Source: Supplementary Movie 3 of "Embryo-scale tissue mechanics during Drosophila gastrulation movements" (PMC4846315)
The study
The authors film whole living Drosophila embryos with multiview light-sheet microscopy (MuVi-SPIM) during early gastrulation, and use mutants, infrared laser manipulation and a computational model to ask how ventral, lateral and dorsal cells behave and affect one another.

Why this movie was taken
It is part of the basic description of the ventral cell group, apparently in an unmanipulated wild-type embryo (genotype not stated in the caption). Left: surface view of the ventral region, computationally unrolled from the 3D data; the grey signal outlines cells, presumably with the membrane marker Gap43::mCherry. Right: the same region after automatic segmentation and tracking; coloured, numbered patches are the software's output. The colour code is not explained and is probably arbitrary; a patch need not always match one cell. The long side of the strip is presumably the anterior-posterior axis; which end is anterior is not stated. The printed clock runs from -10.40 to 17.55 min, about 20 s per frame; zero is a developmental reference point chosen by the authors. No scale bar.

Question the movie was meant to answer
How do the apical outlines and surface areas of ventral cells change over time, if at all?

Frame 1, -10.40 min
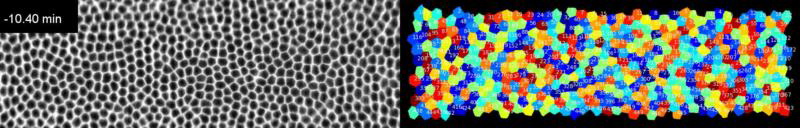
The ventral epithelium is a single sheet of cells about to become mesoderm, and at this point it is still mechanically quiet. Each blastoderm cell forms around one nucleus as membrane grows inward from the embryo surface, so the outlines here, presumably marked by Gap43::mCherry, show apical ends of tall, adhering cells.

From other work, Twist and Snail specify the ventral cells. Through Fog and T48, they recruit RhoGEF2 to the apical side, where Rho1 and Rho kinase activate myosin II. Actomyosin then contracts in pulses across the apex, pulling on adherens junctions. Central rows shrink apically, flanking rows tend to stretch, and the sheet folds inward as the ventral furrow. Tension along the embryo's long axis usually makes constricting cells narrow more across the midline than along it.

By following several hundred tracked apices, the movie tests which cells change area and when. Now the apices are compact, rounded polygons of broadly similar size, with no midline band of small cells, stretched flanks or groove. Modest irregularity looks like ordinary packing variation. The tissue is therefore probably finishing cellularization, although cell depth and myosin, which would confirm this, are not visible in this surface view.

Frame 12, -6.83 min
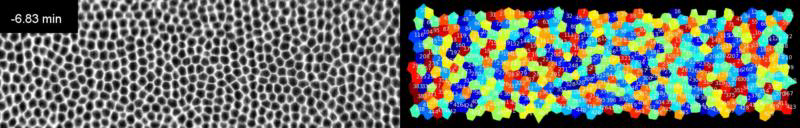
The ventral sheet stays mechanically quiet for these three and a half minutes. Apices keep similar sizes and compact shapes, and no midline band narrows or flank stretches. Tracked cells also keep their neighbours: the row 116, 104, 95 stays in order, as do 160 and 192. The sheet therefore shows no obvious cell rearrangement, and I see no divisions. From other work, these cells are in the long G2 of cycle 14, with Tribbles holding back String/Cdc25 so that mitosis does not interfere with folding.

Small changes in outline come and go without accumulating, so any contractile pulses are not yet producing lasting apical shrinkage. Patches that appear or change shape at the strip's border probably reflect segmentation, not cell behaviour. Membrane is probably still extending basally while Fog/T48 signalling builds up, but neither is visible here. This steady state provides a baseline for measuring later area loss.

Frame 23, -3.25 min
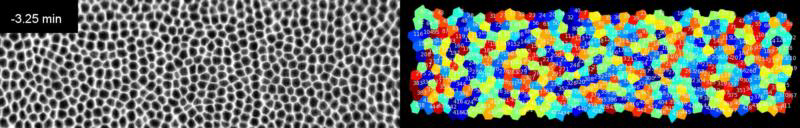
The ventral sheet is still holding its shape, with no lasting apical constriction by about three minutes before the authors' time zero. Apices across the strip remain compact polygons of mixed size. No midline band has become consistently smaller, no flanking cells are drawn toward it, and no groove has formed. The row 116, 104, 95, 87 keeps its order and 160 still touches 192, so the epithelium is holding its junctions without obvious neighbour exchange. The patches gained along the strip's edge are cells entering the segmentation, not tissue growth.

This quiet does not mean the cells are inactive. In other work, early myosin pulses in ventral cells are weak and often reverse, and Twist-dependent stabilization is needed to hold each shortening. Such unratcheted pulses, balanced between neighbours, could explain the small outline changes that do not build up here. That is a guess, since myosin is not visible, and a slight loss of area could be missed by eye.

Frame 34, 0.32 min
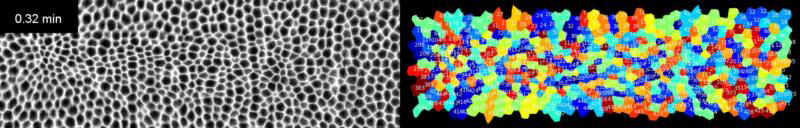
The ventral cells have switched from fluctuating to lasting apical constriction. From about -2.3 min, small apices persist and multiply, most densely in a cluster near one end of the strip, then in an uneven band along the midline. By 0.32 min central apices have lost about a third of their area and the band runs well into the middle of the strip, while the opposite end has changed less. Cells along both margins keep larger apices. Around 160 and 192, tracked patches shrink and crowd together, yet 116, 104, 95 and 87 keep their order, so area loss rather than neighbour exchange explains the crowding.

Small apices sit beside still-open ones, as expected if each cell ratchets its own myosin pulses. Fog/T48 signalling has probably reached the level where Rho1-driven actomyosin holds each shortening, though myosin is not visible. The early lead at one end could reflect earlier activation or weaker local resistance. No groove has formed, so constriction precedes visible folding. Spiky border patches are probably segmentation errors, not stretched cells.

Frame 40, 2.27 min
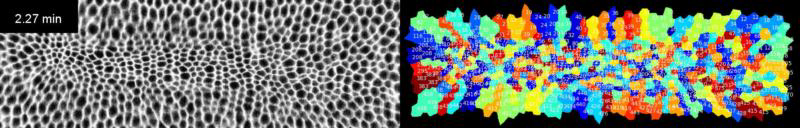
The constricting ventral cells now act as a connected contractile band, and their neighbours yield to the pull. Between 0.32 and 2.27 min the scattered small apices fill in to form a nearly continuous midline band, while cells at the late end stay more open. As the band tightens, flanking apices lengthen toward the midline, first around the early cluster, where they point at it from several sides, then along both flanks by about 2 min.

Stretching that follows neighbouring shrinkage suggests the flanks are pulled passively through adherens junctions. In other work, flanking cells have less active apical myosin and so give way, but neither myosin nor tension is visible here. Stretched flanks could also supply surface as the band narrows, with little need for neighbour exchange. The enlarging border patches carry repeated numbers, such as 383, and probably group several cells, so they do not measure single-cell stretch. No cells have clearly disappeared into a furrow yet.

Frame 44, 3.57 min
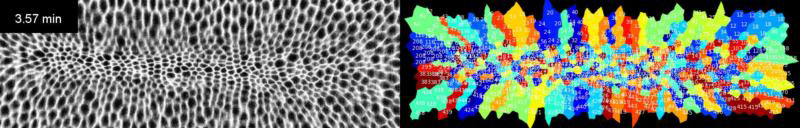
The contractile band is tightening across the midline, and its pull now reaches cells around its whole perimeter. Between 2.27 and 3.57 min the ventral tissue in the band narrows by about a fifth but also shortens along the embryo's axis by about a tenth. Constriction is therefore biased across the embryo rather than confined to that direction. This fits the known bias, in which the long axis resists shortening more, though tension is not measured here.

Flanking apices on both sides grow longer toward the midline. At the late end, cells that were still rounded now fan out toward the band, and those on the midline beyond each end lengthen along the embryo's axis as both ends are drawn toward the middle. The band therefore pulls lengthwise too, and the tissue yields to it. The stretch builds steadily, as expected if actomyosin keeps ratcheting and the neighbours yield.

A few larger apices persist inside the band, so constriction remains uneven. No groove is visible, although early bending could foreshorten apices in this unrolled view. Sudden jumps in border patches, such as 20, reflect added segmented area, not cell growth.

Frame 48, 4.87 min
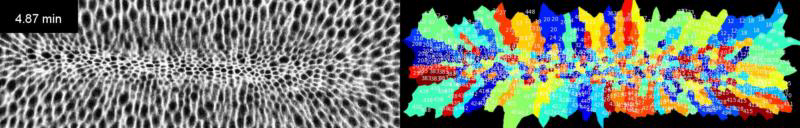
The contractile band keeps narrowing across the midline while its ends continue to be pulled inward. Between 3.57 and 4.87 min the ventral tissue loses about a sixth of its width but only about a twelfth of its length, so it converges more from the sides than from the ends. Many apices inside it are now small ovals lying along the embryo's axis, the shape expected when tension gives more resistance to shortening in that direction. A few rounder, larger apices persist near both ends, so constriction is still uneven there.

Flanking cells lengthen further toward the band. Those directly beside it become thin and indistinct, with crowded membranes, while cells farther out stay clear. The innermost flanks may be strongly stretched, or they may be starting to tilt as the sheet bends, which would foreshorten them in this unrolled view. The midline apices remain visible, so any bending is shallow and no cells have clearly gone inside.

The change is gradual, consistent with continued ratcheting rather than a sudden collapse. Groups such as 208 and 116 keep their relative positions, giving no sign of large-scale mixing.

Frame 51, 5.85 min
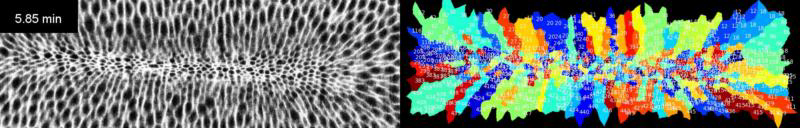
The ventral band continues to converge across the midline, and constriction within it is becoming more even. In this minute the band narrows modestly, and its shortening along the axis has almost stopped. At the late end, several apices that were still open shrink toward the size of their neighbours, so the lagging cells are catching up. A few larger apices remain there and at the opposite end. Near the middle, some apices are now short slits along the embryo's axis, so these cells continue to lose width more than length.

The flanking cells beside the band form a wider zone of thin, blurred outlines, giving the band a sharper edge. They may be stretching further, or their apices may be tilting as a shallow fold begins; this flattened view cannot separate the two. Midline apices are still in view, so internalization is not yet evident. The 208 and 383 groups keep their order, with one thin tracked group still between them, consistent with shape change rather than mixing. New spikes on border patches such as 116 are probably segmentation changes.

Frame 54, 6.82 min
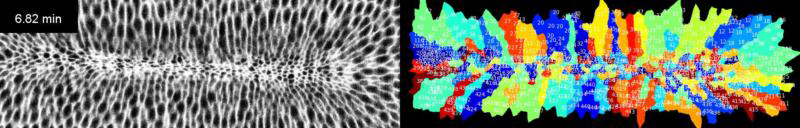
The ventral band is now tightening most in its middle stretch, while both ends stay broader. Over this minute the midline apices there shrink into a thin strip of crowded membrane with only scattered open slits, whereas at the end near patches 18 and 415 a wider group of small, rounded apices remains distinct. The band keeps its length, so lengthwise shortening has stopped while narrowing goes on. Mid-band cells have neighbours pulling along the axis on both sides, while end cells are also linked to less constricted tissue beyond them, which may explain the difference, but tension is not measured here.

Flanking cells stay stretched toward the band and their inner ends draw closer to the midline, so they probably supply the surface the band gives up. Part of the loss of clear apices mid-band is probably the first inward bending: a cross-section of what appears to be the same embryo, from another movie of the study, shows a very shallow ventral dimple from about 6.5 min. No open groove is visible at the surface. The new spikes near 18 are segmentation edges, not protrusions.

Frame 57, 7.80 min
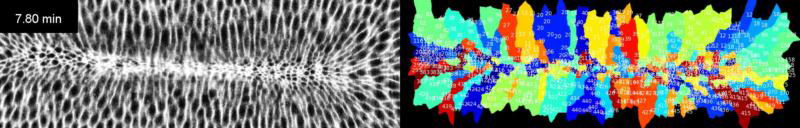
The ventral band is compacting further along its middle, and the sheet is passing from apical constriction to inward folding. Over this minute the open slits there largely give way to a continuous, ragged strip of crowded membrane, most marked toward the 116/383 end. Beyond that strip, midline cells near 116 and 383 keep larger apices, while those toward 18 and 415 remain small but separately visible. The band narrows steadily and no longer loses length.

From other work, constricting cells roughly conserve volume, so their contents move basally and they lengthen before the sheet buckles; that depth change is hidden in this surface view. The flanks beside the strip stay long and blurred, with their inner ends close to the midline. Tilting probably contributes to that blur, because a cross-section of what appears to be the same embryo, from another movie of the study, shows a small ventral notch by 7.8 min. There is still no open groove here and the flanks have not met, so any internalization is shallow. Segmented patches along the midline are now fragmented, so their areas are a less reliable measure of single-cell constriction.

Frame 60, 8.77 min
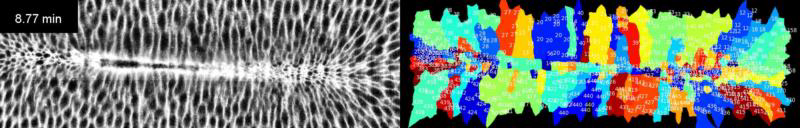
The ventral sheet has now folded far enough to open as a furrow at the surface. At 8.12 min the mid-band is still a strip of crowded membrane. By 8.45 min a short dark groove opens in the part nearer the 116/383 end, and by 8.77 min it has lengthened toward the middle, bordered by two bright, parallel lips. Midline apices no longer appear within it, so they have probably dropped below the sampled surface. This is the first direct sign of internalization in this view, although depth is not measured.

The groove opens where single apices were lost first, while cells toward 18/415 and beyond the 116/383 end still show small apices. The fold therefore deepens locally first and spreads along the axis. In other embryos the furrow is also deepest near the middle and propagates toward both poles, although myosin and constriction are fairly uniform along the axis, which suggests buckling of the whole contractile sheet (PMC9187723). The lips are probably flanking cells tilting over the edge, their membranes seen edge-on. Long patches in the groove no longer represent single apices.

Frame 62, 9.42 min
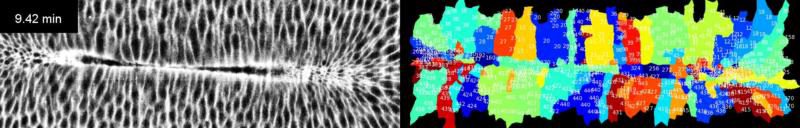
The furrow is now spreading along the embryo's axis as successive groups of constricted cells fold in. In about 40 seconds the groove roughly doubles in length. It extends mostly toward the 18/415 end and only slightly the other way, taking in places where small, crowded apices were visible at 8.77 min. Such rapid spread is probably a mechanical relay: cells already primed by constriction buckle once their neighbours bend and pull on them through shared junctions. A simultaneous local threshold could look similar.

By 9.42 min the groove has narrowed to a thin line near its middle but stays open on both sides of it, so the flanking lips are starting to come together there. The flanks remain elongated and now reach the groove's edge, moving in as the mesoderm drops from view. Small apices persist beyond both ends, so these cells have constricted but not yet folded. Tracked midline fragments are disappearing or merging, which reflects lost segmentation of internalizing cells, not cell death or fusion.

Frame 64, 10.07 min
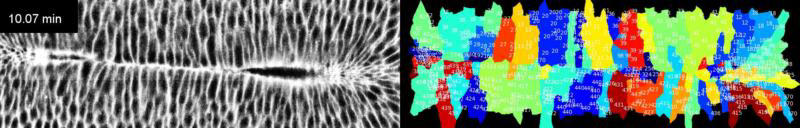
The furrow is now closing along its middle while its ends keep folding in. Over 40 seconds the thin stretch seen at 9.42 min becomes a long, bright seam where the flanks meet, and this seam lengthens in both directions. The remaining openings shift outward. The one toward 18/415 is broad and advances into the small, crowded apices there, while the one toward 116/383 is narrower and also moves outward. Each stretch of midline therefore seems to pass through constriction, opening and closure in turn, with the middle now ahead of both ends.

Flanking cells now reach the seam with clearer outlines. The blurred cells beside the groove have probably tilted over and gone in with the mesoderm, which favours bending as part of that earlier blur. In other work, ventral cells shorten during this phase, helping draw the sheet inward; that is hidden here. Midline fragments such as 256 and 273 shrink or vanish as tracked flanks come to abut, consistent with internalization rather than extreme area loss.

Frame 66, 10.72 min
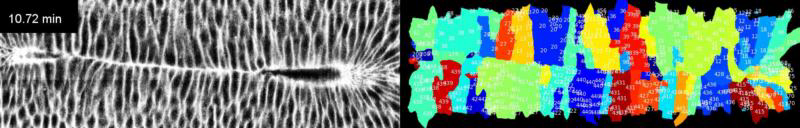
The furrow keeps zippering outward from its closed middle, so internalization now advances at both ends. Over 40 seconds the seam lengthens both ways. Toward 18/415 the groove's leading edge moves steadily into the small, constricted apices, while the closing edge behind it advances at first and then nearly stalls at a small, irregular notch. That opening therefore ends slightly longer, suggesting that folding and closing are separate steps that need not keep pace. Toward 116/383 the opening shifts outward and becomes fainter and narrower; the fold there may be shallower or may only be starting later.

Beyond the 18/415 end, cells still radiate toward the groove's tip, as if the moving fold carries its pull along the axis. Flanking cells meet the seam as long, clearly outlined apices, still stretched rather than relaxed. These flanks are also beginning to spread apart toward both ends, so the tissue that shortened along the axis during constriction is lengthening again. In other work, marginal mesoderm cells follow the central ones inside before mesectoderm meets at the midline, so some cells at this seam may still be due to enter; no fate marker distinguishes them here. Fewer midline fragments remain between tracked flanks.

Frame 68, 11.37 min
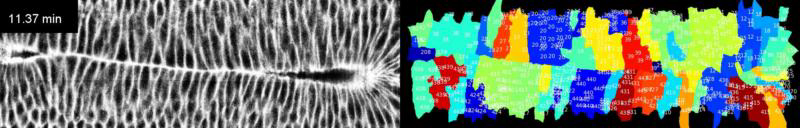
The furrow keeps closing outward from its middle, and the lag at the 18/415 end is now being made up. For about 20 seconds the closing edge there barely moves while the groove lips draw together. By 11.37 min the irregular notch has become a long taper, ragged and partly bridged by membrane, as if the lips touch at scattered points before sealing. The leading edge still advances, and the zone of small apices ahead of it shifts outward, with neighbouring cells still fanned toward it. Part of this advance is the tissue itself moving toward that end, so the tip is carried as well as spreading.

Toward 116/383 the opening also moves outward and becomes darker and better defined, so the fold there was probably starting late rather than staying shallow.

Flanking apices remain long along the closed seam, so closure has not yet relaxed them. Probably the invaginating mesoderm still pulls on them through their junctions, though a slow viscous recovery could look the same.

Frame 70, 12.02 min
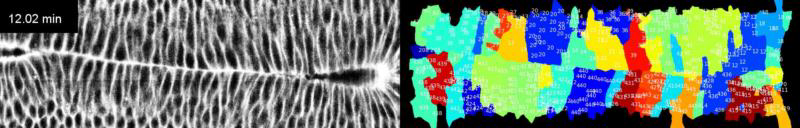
The ventral furrow continues to seal outward, and at the 18/415 end closure has now outpaced opening. The ragged taper of 11.37 min shrinks to a few dark gaps by 11.70 min and by 12.02 min is a continuous seam apart from a small notch where the groove begins, so the scattered lip contacts led to full apposition within about 40 seconds. The leading edge also advances, faster in the first 20 seconds, and the groove ends shorter overall. About half of that advance is the tissue ahead being carried outward; the rest is fold spreading into it. The small constricted apices there form a narrower zone and several midline fragments leave the segmentation, consistent with some of these cells folding in.

At the other end, tissue also drifts outward and the closing edge moves toward the field's limit, where the groove's far tip can no longer be judged. The surface beside the seam is thus lengthening along the embryo's axis as the mesoderm goes inside, either by recoil from earlier shortening or by an early axis-extending pull.

Flanking apices stay long beside the seam, while cells farther out, especially along the 424/415 side, remain rounder. Stretch therefore seems to fade with distance from the fold, as expected if pull is passed from cell to cell, though graded stiffness could contribute.

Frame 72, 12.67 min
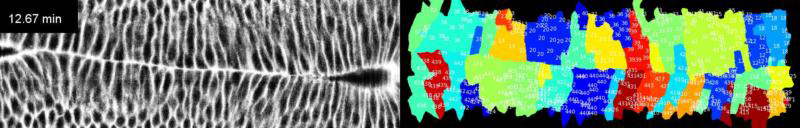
The ventral furrow is still moving toward the 18/415 end, sealing behind as its tip advances, but the two edges advance unevenly. The leading edge moves outward steadily and the crowded, constricted apices ahead of it shrink to a narrow rim near the field's limit. About half of the tip's advance is tissue being carried outward with it, so some of those cells have probably folded in while others have simply left view. The closing edge barely moves for the first 20 seconds, then advances as the thin taper becomes seam. This stop-and-go pattern recurs here, as expected if the lips must draw close along a stretch before apposing.

The opening toward 116/383 occupies less of the field, partly because that tissue is drifting outward in the opposite direction. The two halves of the sheet are therefore moving apart along the embryo's axis. Flanking cells stay long beside the seam, and rounder cells remain farther out, so closure still brings no clear relaxation. The enlarging patch between 12 and 415 spans the groove and its flanks, so its growth reflects segmentation, not apical expansion.

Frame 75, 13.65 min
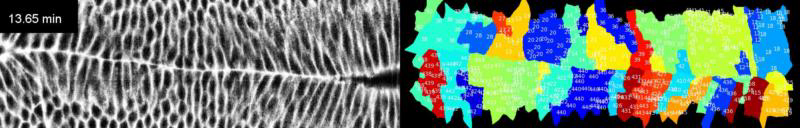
The furrow is now folded along nearly the whole visible ventral midline, and sealing has become the main movement left in view. Toward 18/415, the last rim of crowded, constricted apices disappears by about 13.3 min and the groove runs off the field, so its leading edge can no longer be followed. Behind it, the closing edge advances slowly and unevenly, pausing around 13.0-13.3 min before more of the taper seals, while the lips draw slightly closer. At the 116/383 end, the opening slips out of the field as the tissue spreads outward, with cells converging on it. It has not necessarily sealed: a wider view of what appears to be the same embryo, from another movie of the study, shows a gap persisting just beyond this limit.

Flanking cells near the 18/415 opening remain long. Along the older seam toward 116/383, rounder cells now lie nearer the midline, especially on the 424 side. Either the stretched cells have begun to shorten, or some have slipped inside and drawn lateral ectoderm inward. Outlines alone cannot separate these, but stretch no longer looks equally sustained along the seam.

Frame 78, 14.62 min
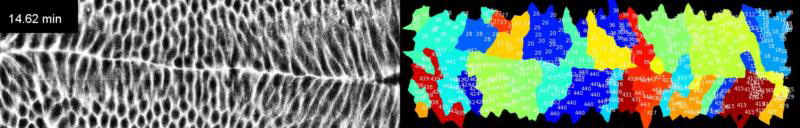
The ventral furrow is almost sealed across the visible midline, with the opening at the 18/415 end now reduced to a short notch at the field's limit. The closing edge advances at a fairly even pace, roughly a cell width every 20 seconds, and the lips ahead of it draw together. Tissue there is still drifting outward, so part of the opening is leaving the field rather than closing in it.

Beside the older, central seam, short oval apices now sit close to the midline on the 20/28 side as well, while apices near the late-closing end remain long and slanted. On that side the cells at the seam stay in place and become shorter, with little inward movement of the rows behind them. Shape recovery of the same cells therefore explains the change better than replacement by lateral cells. In other work, mesectoderm cells from the two sides meet at this seam, but no fate marker identifies them here.

At the opposite end, on the 439/424 side, an oblique bright crease has appeared away from the midline. The growth of patch 415 reflects merged segmentation, not cell expansion.

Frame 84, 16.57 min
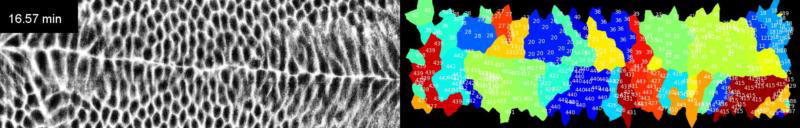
The ventral furrow is now sealed along the whole visible midline, and the surface epithelium is settling around it. The last notch at the 18/415 end leaves the field between about 15.3 and 15.6 min. It has moved on rather than closed: a wider view of what appears to be the same embryo, from another movie of the study, shows an opening persisting beyond this limit. Within the field the seam stays continuous. Over the central seam, oval apices now lie close to it on both sides, while apices toward 18/415 remain long and slanted. The same central cells can be followed as they shorten, so this is mainly relaxation after closure, with at most a small contribution from lateral cells.

At the opposite end, on the 439/424 side, the oblique bright crease sharpens away from the midline, and cells beside it become curved and aligned with it. This is the ventrolateral part of the cephalic furrow, which the wider view shows running down each side to meet the ventral seam. The 116/383 end is therefore anterior. Tissue there is also being shaped by this separate fold, which may explain why its cells stay long despite earlier closure.

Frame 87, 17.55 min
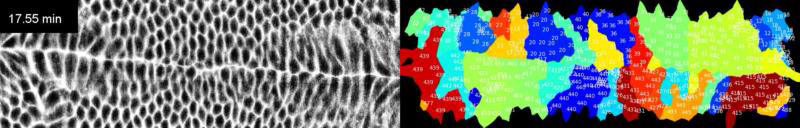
The ventral epithelium now holds its closed form, with the furrow sealed along the visible midline and only small movements in this last minute. The seam neither reopens nor gains a gap, so the new junctional contact between the two flanks appears stable. Central apices remain short ovals up to the seam, about two-thirds as long as they were near 14 min, while those toward the posterior, near 18/415, are still long and slanted. Because the central cells stay in place while shortening, this lingering difference mainly shows that shape recovery is slower than closure and follows its order. A few apices on the seam have become tiny and one drops out of view, so a little tissue may still be tucking in.

Posterior flanks keep drifting toward that end. This may be early germband extension, which in other work overlaps mesoderm invagination (PMC11081494), or remaining recoil. The cephalic furrow crease and the curved cells beside it persist without clear advance. I see no rounded, dividing cells at the seam; in other work, divisions there come later. The shrinking small patch beside 442 is relabelled segmentation, not a constricting cell.

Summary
The ventral epithelium turns local apical contraction into a tissue fold, because its cells pull on one another through shared junctions. From -10.40 to about -2.3 min, apices stayed compact and similar in size. Lasting constriction then began patchily and had filled a midline band by 2.27 min, while flanking cells lengthened toward it. From 2.27 to 5.85 min the ventral tissue narrowed by over two-fifths and shortened along the axis by about a fifth; from then to 7.80 min it only narrowed. Shallow bending began by about 6.5-7.8 min, as a cross-section of what appears to be the same embryo shows. A groove opened at the surface at about 8.45 min and spread along the axis as constricted cells left the surface. From about 10 min, its middle sealed where the flanks met, and closure moved outward, while the surface beside it lengthened again along the axis. The openings left the field rather than closing in it, the last at about 15.3-15.6 min. By 17.55 min, central cells beside the seam were again short ovals, while those toward 18/415, the posterior end, remained long.

From other work, Twist, Snail, Fog and T48 activate apical actomyosin in these cells. The sequence fits that mechanism, but myosin, force and cell depth were not visible here. Passive stretching of the flanks is therefore inferred.

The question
Yes: ventral apices change strongly, and differently by position. In the middle of the strip, central apices lose about a third of their area by 0.32 min, half by 2.27 min and 60% by 3.57 min, some becoming narrow ovals or slits along the axis, before folding from view (8.77 min onward). Apices at the margins of the field lengthen toward the midline and are about half again as large as at the start by 6.82 min. Near the central seam, the long shapes then shorten again (12.67-17.55 min).

The movie answers clearly for direction, and in relative terms for area until about 6 min. It has no scale bar or plotted areas, new cells enter at the margins, tilting foreshortens apices near the fold, and many later patches group several cells.

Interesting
First, folding opened locally, nearer the 116/383 (anterior) end, then travelled toward 18/415. Bending may be relayed between primed cells, cells may reach threshold at different times, or the whole sheet may buckle, as proposed from other embryos (PMC9187723). The early spread is clear; its cause is uncertain. Laser-blocking constriction ahead of the groove, with myosin imaged, would test whether the fold can cross passive tissue.

Second, the tissue shortened along the axis during constriction and lengthened again as the furrow closed, mostly from 9.4 to 13.7 min. From about 10.7 min this carried the posterior tip of the groove outward, accounting for roughly half its advance. This could be recoil, early germband extension or pull from the posterior. The movement is clear, its cause is not, and it is one embryo. Comparing embryos without germband extension or posterior midgut invagination would test this.

Third, central cells beside the seam shortened in place while late-closing regions stayed stretched (13.65-17.55 min). This favours delayed relaxation over replacement by lateral cells, although a few small seam cells may still enter. Single-cell tracking with a mesectoderm marker such as single-minded, and laser cuts to test residual tension, would settle it.

